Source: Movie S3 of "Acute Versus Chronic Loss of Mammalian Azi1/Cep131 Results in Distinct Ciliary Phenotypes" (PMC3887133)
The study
Azi1 is a conserved protein of the centrosome and cilium base. The authors compare siRNA knock-down of Azi1 in cultured cells with mice homozygous for a gene trap in Azi1 (Azi1 Gt/Gt), and examine cilia, tissues and sperm.

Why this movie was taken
It is part of the examination of sperm from adult males; a companion movie (Movie S2) shows wild-type sperm. This one shows live sperm from Azi1 Gt/Gt mice, dissected from the epididymis (most likely the cauda, as in the matching figure; the caption does not say) into M2 medium and held in a sealed glass capillary. The matching figure used mutant sperm undiluted and without methyl cellulose, while wild-type sperm was diluted 1:5 in 1% methyl cellulose. Single grey-scale panel, with no fluorescent marker or colour code. Macroscope, 5x objective at zoom 5, camera running at 30 frames per second; 500 frames. No clock or scale bar is visible in the frames supplied.

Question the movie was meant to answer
Do sperm from these mice move, and if so, how?

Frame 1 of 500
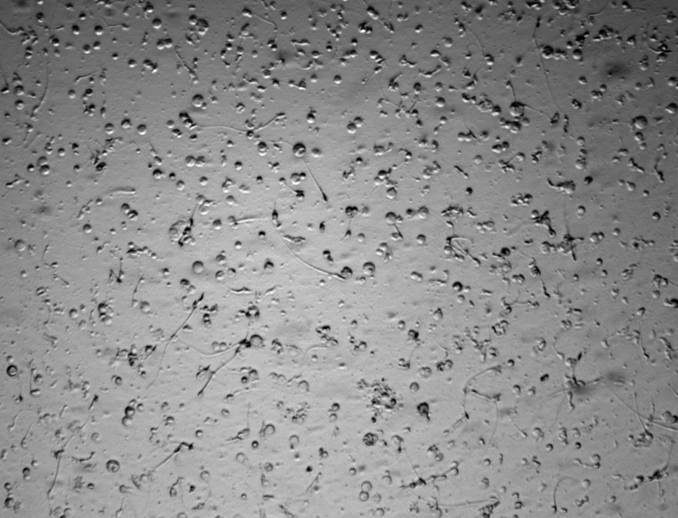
A mature mouse sperm is a hook-shaped head carrying condensed DNA, joined to a flagellum about 120 µm long. The flagellum's 9+2 microtubule axoneme is driven by ATP-powered dyneins: as doublets slide against one another, bends travel down the tail and push the cell forward. Sperm are kept quiescent in the cauda epididymis and normally start beating, several times a second, within moments of release into a bicarbonate- and calcium-containing medium such as M2. The axoneme grows from a centriole in the round spermatid, where Azi1, a centrosome and cilium-base protein, could matter for building the tail. The movie asks whether tails made without normal Azi1 can beat.

In this sample, recognisable sperm are a minority. A few cells carry a long, thin flagellum, gently curved or nearly straight, while other dark heads have only a short stalk or no visible tail, although some tails may lie out of focus. Round bodies of varied size dominate, probably shed immature germ cells, residual cytoplasm and perhaps blood cells from dissection. If this sample was also left undiluted, such sparse sperm suggest poor output or survival of sperm. One frame cannot show beating; the following frames, about 33 ms apart, must test that.

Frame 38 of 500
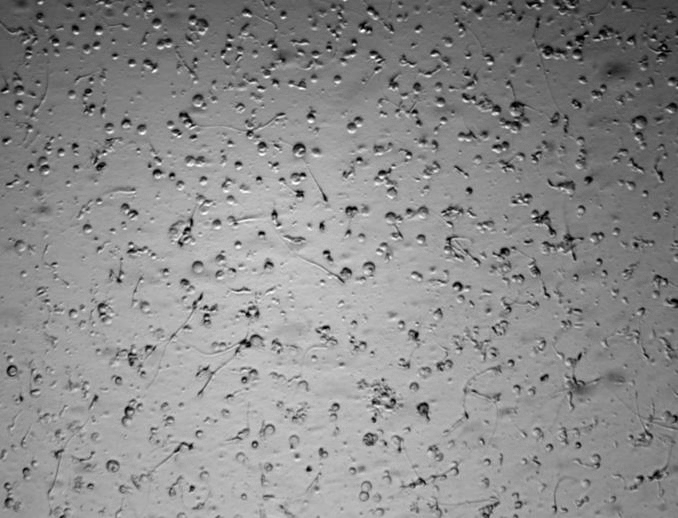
The Azi1 Gt/Gt sperm in the centre of the field is already beating, at about five strokes a second, but it does not swim. Its short, thick dark end against a round cell is the head, hinged at the neck to a long tail that alternates between a bow and a flatter, mildly S-shaped form. The tail bows again six times in these 1.2 s, holding each bow for only 0.07 to 0.17 s. When the tail bows the head swings the opposite way about the neck, so the flagellum is wagging its own head. Neighbouring round cells do not move with it, so drift cannot explain this. Dyneins in this axoneme must still be using ATP to slide doublets. The mid-tail travels only about half a head length and the thin distal tail stays still, so little thrust would result.

Three other tails also move. A nearby straight-tailed sperm flicks its head to one side at about 0.1 s and back at about 1 s. A third, whose tail crosses those of resting neighbours, quivers almost from frame to frame, and so does a faint fourth tail at the edge of the field. Most other recognisable sperm are still, as dead cells or cells with defective axonemes would be.

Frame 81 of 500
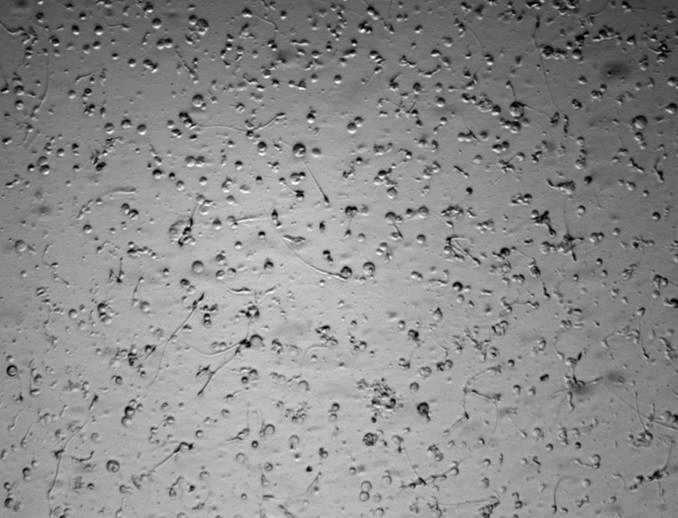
The central Azi1 Gt/Gt flagellum keeps beating in place, with six new strokes in 1.4 s, about four a second. The intervals between strokes vary from about 0.17 to 0.37 s, with rests in the flatter shape of up to 0.3 s, so the rhythm is irregular rather than metronomic. In wild-type mice, cauda sperm beat at about 2.7 per second at rest and about 9 per second with bicarbonate (PMC2991337), so this rate is not abnormally low. What fails is the conversion of strokes into progress: the swing is small, the distal tail hardly moves, and the cell stays beside the same round cell. Weak or badly coordinated dyneins could cause this, and so could adhesion of the tail to glass or a neighbour.

The nearby straight-tailed sperm nods its head to the same side four times, at uneven intervals, while the round cell over its tail stays fixed. Its axoneme is therefore active too, though slower. The third sperm keeps quivering, at a rate near the limit that 30 frames a second can resolve. Most of the remaining sperm show no bending.

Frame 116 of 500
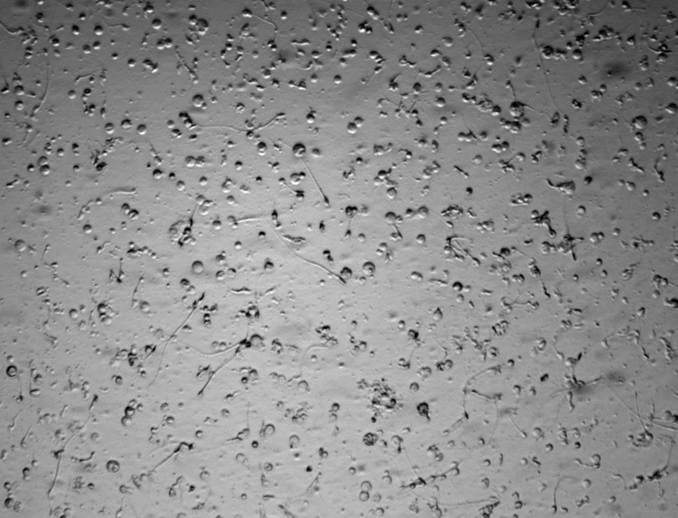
The central Azi1 Gt/Gt sperm slows to about three strokes a second, still without swimming. Its tail bows three more times in 1.2 s, at intervals of about 0.3 to 0.4 s, and rests between strokes in the flatter shape for up to about 0.3 s. The axoneme can thus stay ready and fire again, so loss of normal Azi1 has not abolished motility in every tail.

The swing is largest in the middle of the tail and shrinks toward the thin end, where roughly the last third stays still beside a dark body. The sperm's own head is at the swinging end, so this still part is its distal tail, which may be stuck to the glass or the neighbour, or may simply not bend. Mouse sperm that tether to a surface are often held at the base of the head (PMC4354980), which is not the pattern here.

The nearby straight-tailed sperm carries its head to one side and back, then to that side again, pausing for about 0.2 s at each end. Most other recognisable sperm remain still, as dead or structurally defective tails would.

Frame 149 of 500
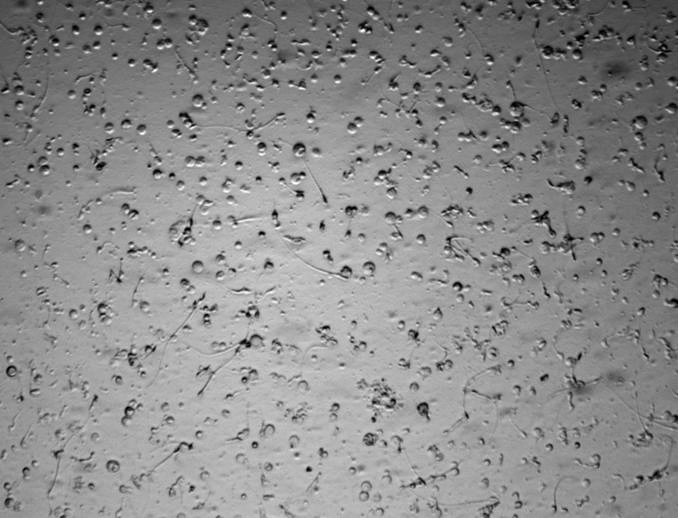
The central Azi1 Gt/Gt flagellum beats faster again, with five strokes in 1.1 s, about 4.5 a second, but does not swim. The flatter shape is not simply a straightened bow: the part nearest the head curves the opposite way while the distal part keeps its curve, giving a shallow S. Opposing groups of dyneins are therefore probably taking turns in the proximal tail, although recoil to a slightly S-shaped resting form could look similar. Since the reversal is confined to the proximal and middle tail and fades before the tip, it would give little thrust.

The nearby straight-tailed sperm shifts its head across about 0.3 s into the interval and stays there, apart from one brief nod back. Long holds of this kind suggest that its axoneme is slow to switch sides. The third sperm's tail and head still quiver rapidly. Most other sperm show no clear bending, so activity varies between cells of one genotype.

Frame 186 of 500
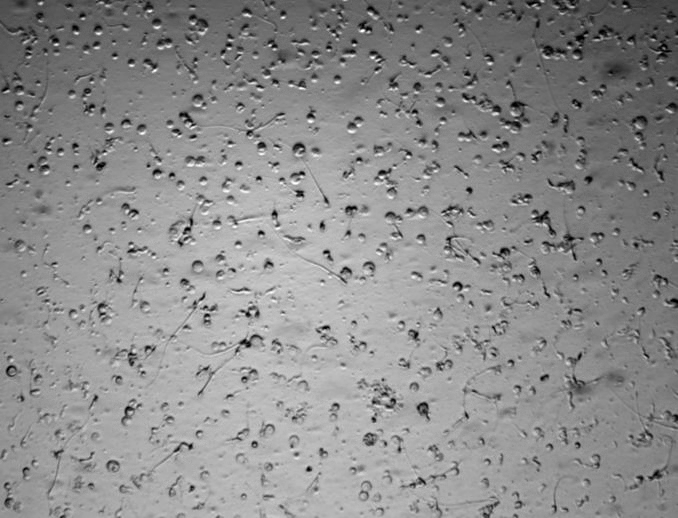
The central Azi1 Gt/Gt flagellum bows four more times in 1.2 s, at intervals of about 0.13 to 0.43 s. The shortest corresponds to more than seven beats per second, so dyneins can switch quickly even though they do so irregularly. Bowing and flattening are equally abrupt, each mostly complete within one or two frames, about 33 to 67 ms. A slow elastic return after a powered bend would not look like this, though a fast recoil remains possible.

The cell is not swimming, but its head has edged forward along its own axis by about a fifth of a head length since the start, while the round cell beside it has not moved. So slow a creep could come from weak thrust against a partly stuck tail.

The nearby straight-tailed sperm swings its head out and back twice, then out once more near the end. It is a second slow, intermittent beater. Most other recognisable sperm stay still.

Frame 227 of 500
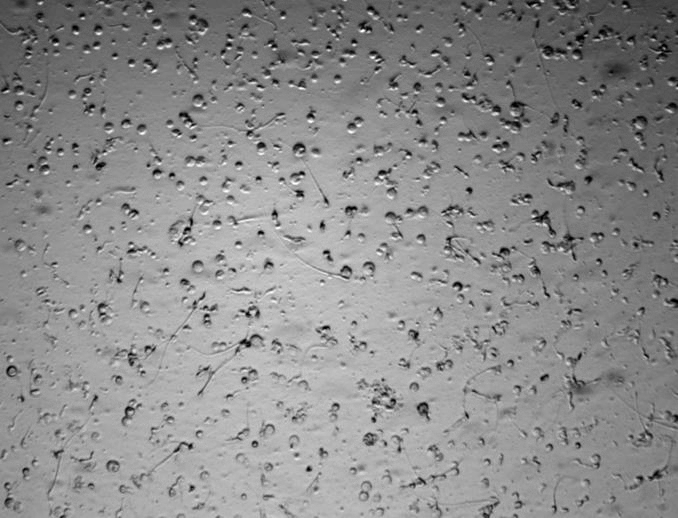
The central Azi1 Gt/Gt flagellum reaches its fastest beat so far, with nine strokes in 1.4 s, about 6.5 a second, at intervals of 0.1 to 0.23 s. It never rests in either shape for more than about 0.2 s. This approaches the rate of bicarbonate-activated wild-type cauda sperm (about 9 per second, PMC2991337), so ATP supply and dynein switching can support rapid cycling in this tail, at least for a second or so.

Faster beating still brings no swimming. The stroke keeps the same small swing, with the distal tail nearly still, so a low beat rate is not what prevents progress. A bend that is too small, or that dies out along the tail, explains it better, whether the cause is a defect in the axoneme or adhesion.

The nearby straight-tailed sperm holds its head in one position throughout, the longest hold seen in it so far, so the two tails are not being moved by a shared current. The third sperm keeps quivering.

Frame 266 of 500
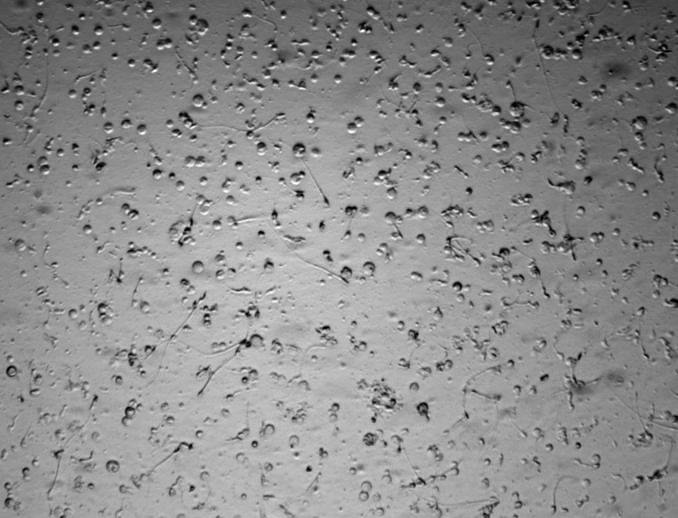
The central Azi1 Gt/Gt axoneme keeps beating at about four strokes a second, with five new strokes in 1.3 s. Its rhythm is uneven at both ends of the stroke: it stays flat for just over 0.2 s near the start and later holds a bow for 0.2 s, longer than its usual bow of about 0.07 s. The axoneme can therefore hesitate in either shape. That fits variable dynein switching better than a tail that always relaxes to one resting form, though contact between the head and the round cell could also catch it in the bow.

The nearby straight-tailed sperm resumes after its long hold. It swings its head across and back twice, in quick jumps separated by pauses of about 0.3 to 0.4 s. Quick jumps between two preferred positions suggest an active flip of the axoneme rather than drift, which would be slow and one-way. Neither cell swims, and most other recognisable sperm remain still.

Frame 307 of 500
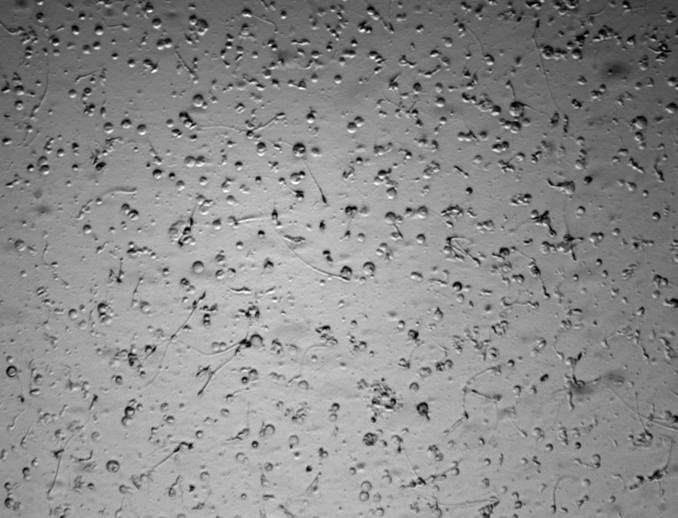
The central Azi1 Gt/Gt axoneme settles into a slower, fairly even beat: five strokes in 1.4 s, mostly 0.3 to 0.37 s apart, with the last following after only 0.2 s. Each bow is brief, about 0.03 to 0.1 s, and most of each cycle is spent in the flatter, mildly S-shaped form for 0.2 to 0.27 s. The beat is thus asymmetric in time as well as in shape. Late initiation of the bowing stroke, or bending that is weakly biased to one side, could explain this.

The head has now crept forward by about a third of a head length since the start, while neighbouring round cells have kept their places. The beat therefore moves the cell a little, but far too slowly to count as swimming.

The nearby straight-tailed sperm flips its head to the other side about 0.9 s in and holds it there to the end, with the tail bending where it meets the head. This is the same two-position movement as before, now with a long hold.

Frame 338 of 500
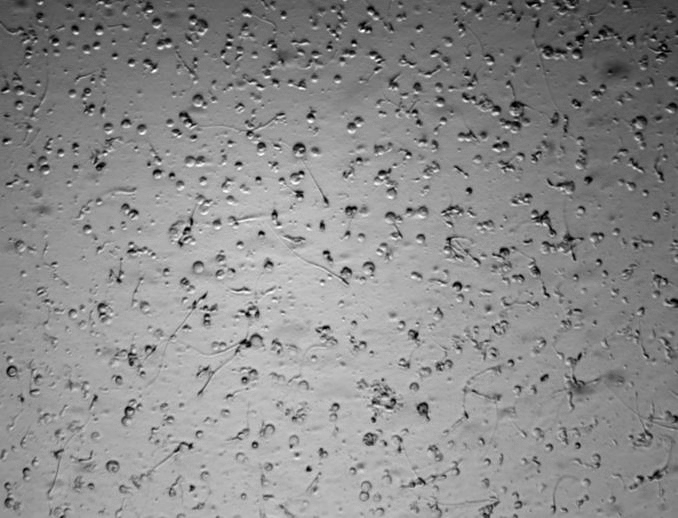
The central Azi1 Gt/Gt axoneme slows to its lowest rate so far, with only two new strokes in 1.0 s. Its tail flattens from a bow, bows briefly about 0.3 s in, and rests flat for 0.4 s. It then holds a longer bow of about 0.2 s, wavering once partway, before flattening again. The 0.4 s rest is the longest so far and contains no hidden stroke. Dyneins still drive a full swing afterwards, so the slow step is probably starting the stroke rather than making it; briefly limited ATP or contact with the round cell could also delay it.

During the rest the tail is mildly S-shaped, its proximal part curving opposite to the distal part. The swing remains small and the distal tail still.

The nearby straight-tailed sperm jumps its head back across about 0.2 s in and then stays there. That return shows again that its shift is reversible bending and not drift. The third sperm keeps quivering, its tail changing between straight and slightly bowed from one frame to the next.

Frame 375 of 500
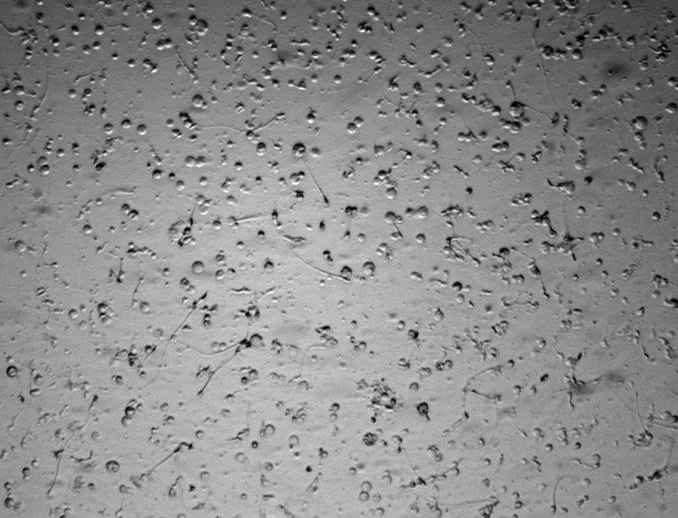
The central Azi1 Gt/Gt axoneme pauses, then restarts. Its tail stays in the flatter, mildly S-shaped form for nearly the first half second, the longest rest yet at about 0.5 s including the moments just before. It then fires four strokes in the remaining 0.75 s, at intervals of about 0.13 to 0.37 s. The restart is at full swing rather than building up gradually, so the tail had not run out of ATP. Its dyneins were probably late to start a stroke, as an axoneme with unstable control of bending might be.

The flat form is the commonest place for this tail to stop, which suggests that its resting shape lies near it. The cell does not swim, and the distal tail remains still.

The nearby straight-tailed sperm flips its head across at about 0.7 s and back a quarter-second later. Its jumps do not coincide with each of the central tail's strokes, so each tail has its own rhythm. Most other sperm show no clear beat.

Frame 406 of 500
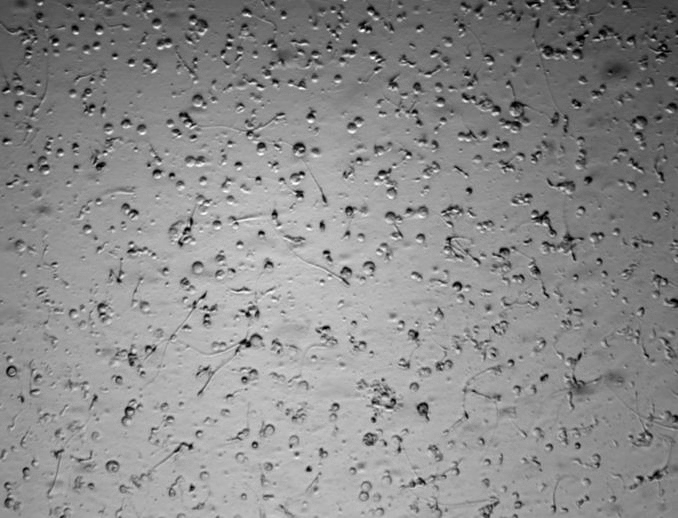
The central Azi1 Gt/Gt axoneme beats fast and without resting: after flattening from the bow it starts in, it bows six more times in 1.0 s, nearly six strokes a second, at intervals of 0.13 to 0.2 s. It spends almost equal time bowed and flat. No stay in the flat form exceeds about 0.13 s. Slow and fast episodes therefore follow each other in the same cell, so its beat is modulated or unstable rather than steadily failing. Fluctuating calcium or cAMP could alter the rate in any sperm, and poorly coordinated dyneins could do so in a defective one; nothing here separates these.

Even at this rate the cell does not swim. Its head has gained only a little under half a head length since the start, and the bend still dies out before the distal tail.

The nearby straight-tailed sperm holds its head on one side for almost the whole interval and flips it across just before the end, while the round cell over its tail stays fixed.

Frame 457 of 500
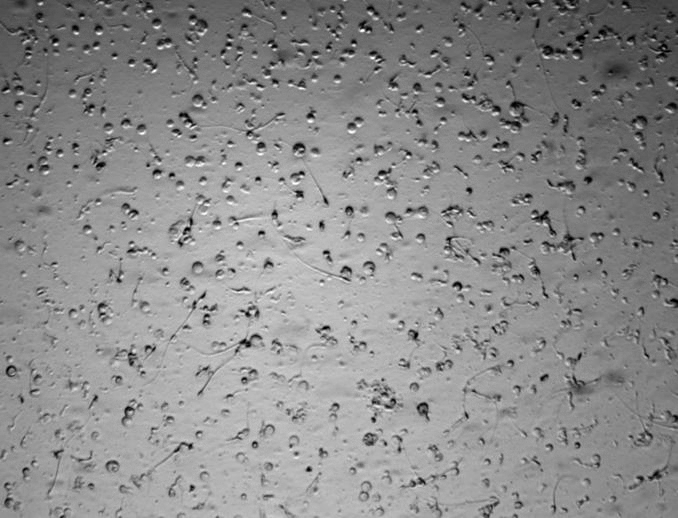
The central Azi1 Gt/Gt axoneme fires a burst and then pauses. Its tail bows seven times in the first 1.1 s or so, at intervals of 0.1 to 0.27 s, rests flat for 0.4 s, and bows again at the end. One bow within the burst is held for about 0.17 s. Bursts separated by rests show that the motor can be switched on and off without loss of swing, so this interval gives no sign that ATP is running down. The strokes remain too small, and too confined to the proximal and middle tail, to carry the cell away.

The nearby straight-tailed sperm becomes more active, moving its head across and back at least three times, with holds from about 0.1 to 0.6 s. Its tail visibly bends near the neck while the round cell farther along stays fixed, so this is true bending of the flagellum.

The rapidly quivering third sperm and the faint fourth tail also continue, the third with a somewhat smaller swing than before.

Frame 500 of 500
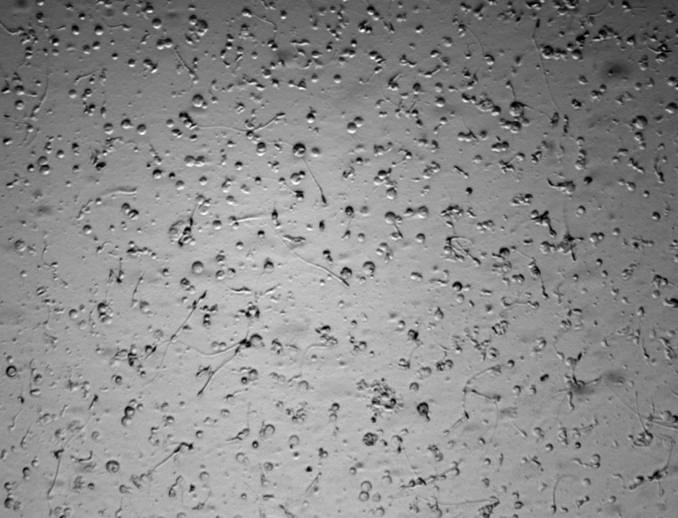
The central Azi1 Gt/Gt axoneme is still beating at full swing at the end, with six new strokes in 1.4 s, about four a second, at intervals of 0.13 to 0.37 s. Rests in the flat form last up to about 0.23 s. The activity is irregular but not fading.

The nearby straight-tailed sperm nods its head repeatedly, at least four times, and its tail now bends clearly close to the neck, so it too is beating feebly. The third sperm and the faint fourth tail at the edge of the field keep quivering.

Over nearly 17 s the central sperm has crept head first by just under half a head length, and no recognisable sperm swims away. By contrast, many wild-type sperm in the companion movie send large waves down the whole tail and cover about half a tail length in a third of a second, although others there are stuck too. Some mutant tails therefore retain motor activity but do not turn it into progress, probably because the axoneme is defective, though adhesion, crowding and cell death may contribute.

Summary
A mouse sperm swims when axonemal dyneins, fuelled by ATP, slide doublet microtubules so that bends travel down the tail. In this Azi1 Gt/Gt sample, one sperm in the centre of the field keeps that motor active throughout without swimming. Its tail alternates between a bow and a flatter, mildly S-shaped form about 70 times in 16.6 s, roughly four strokes a second, and the head swings about the neck in the opposite sense. The rhythm is irregular: about 6 to 6.5 strokes a second near 6 to 7.5 s and 12.5 to 13.5 s, about 2 a second near 10 to 11 s, and rests of up to 0.5 s, the longest from about 11.2 to 11.7 s. It does not fade. The swing shrinks toward the tip and the distal third stays still. The head creeps forward by just under half a head length in all. A nearby straight-tailed sperm flips its head between two positions, with holds from under 0.1 s to about 1.5 s, and two more tails quiver with very small swings, near the fastest rate the camera can resolve. Most other recognisable sperm show no clear beat.

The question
Largely answered. Some Azi1 Gt/Gt sperm move, but none swims. Frames 1 to 16 already show the central tail bowing and flattening several times; frames 227 and 375 show it bowed, and frames 116, 266 and 500 flat, while neighbours stay in place. Frames 289 and 300 show the two head positions of the straight-tailed sperm. In the companion wild-type movie many sperm send large waves along the whole tail and cover about half a tail length in a third of a second, though others are stuck. Weak, non-progressive motility in at least four tails is therefore clear. Whether defective axonemes cause it is not, because adhesion, crowding by round cells, death and preparation differences (the matching figure diluted wild-type sperm in methyl cellulose) remain possible.

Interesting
First, beat rate is not what fails in the central tail. Cauda sperm of wild-type mice beat at about 2.7 per second at rest and 9 with bicarbonate (PMC2991337), and this tail lies within that range. Its bend is small and dies out before the tip. On average the swing near the head leads the middle of the tail by only about 10 ms, so the bend may travel a short way. I am confident of the rate and the small swing, less so of the travel, which is shorter than one frame. High-speed tracing of free mutant sperm would test it.

Second, activity differs sharply between cells of one genotype: irregular beating, two-position flipping, fast quivering and stillness. Axoneme assembly may vary from tail to tail, perhaps through residual Azi1, or the still cells may be dead. The contrast is clear; its cause is uncertain. Viability dye during filming, electron microscopy of the same cells, and reactivation of demembranated sperm with ATP would separate these.

Third, round cells greatly outnumber recognisable sperm, and some heads seem to have short or no tails. This could mean shed germ cells and failed tail building, or dissection debris. The wild-type companion has very few such cells, but it was probably diluted. I am confident of the abundance but not of the identities. Germ-cell and blood-cell markers, sperm counts and testis sections against wild type would decide.

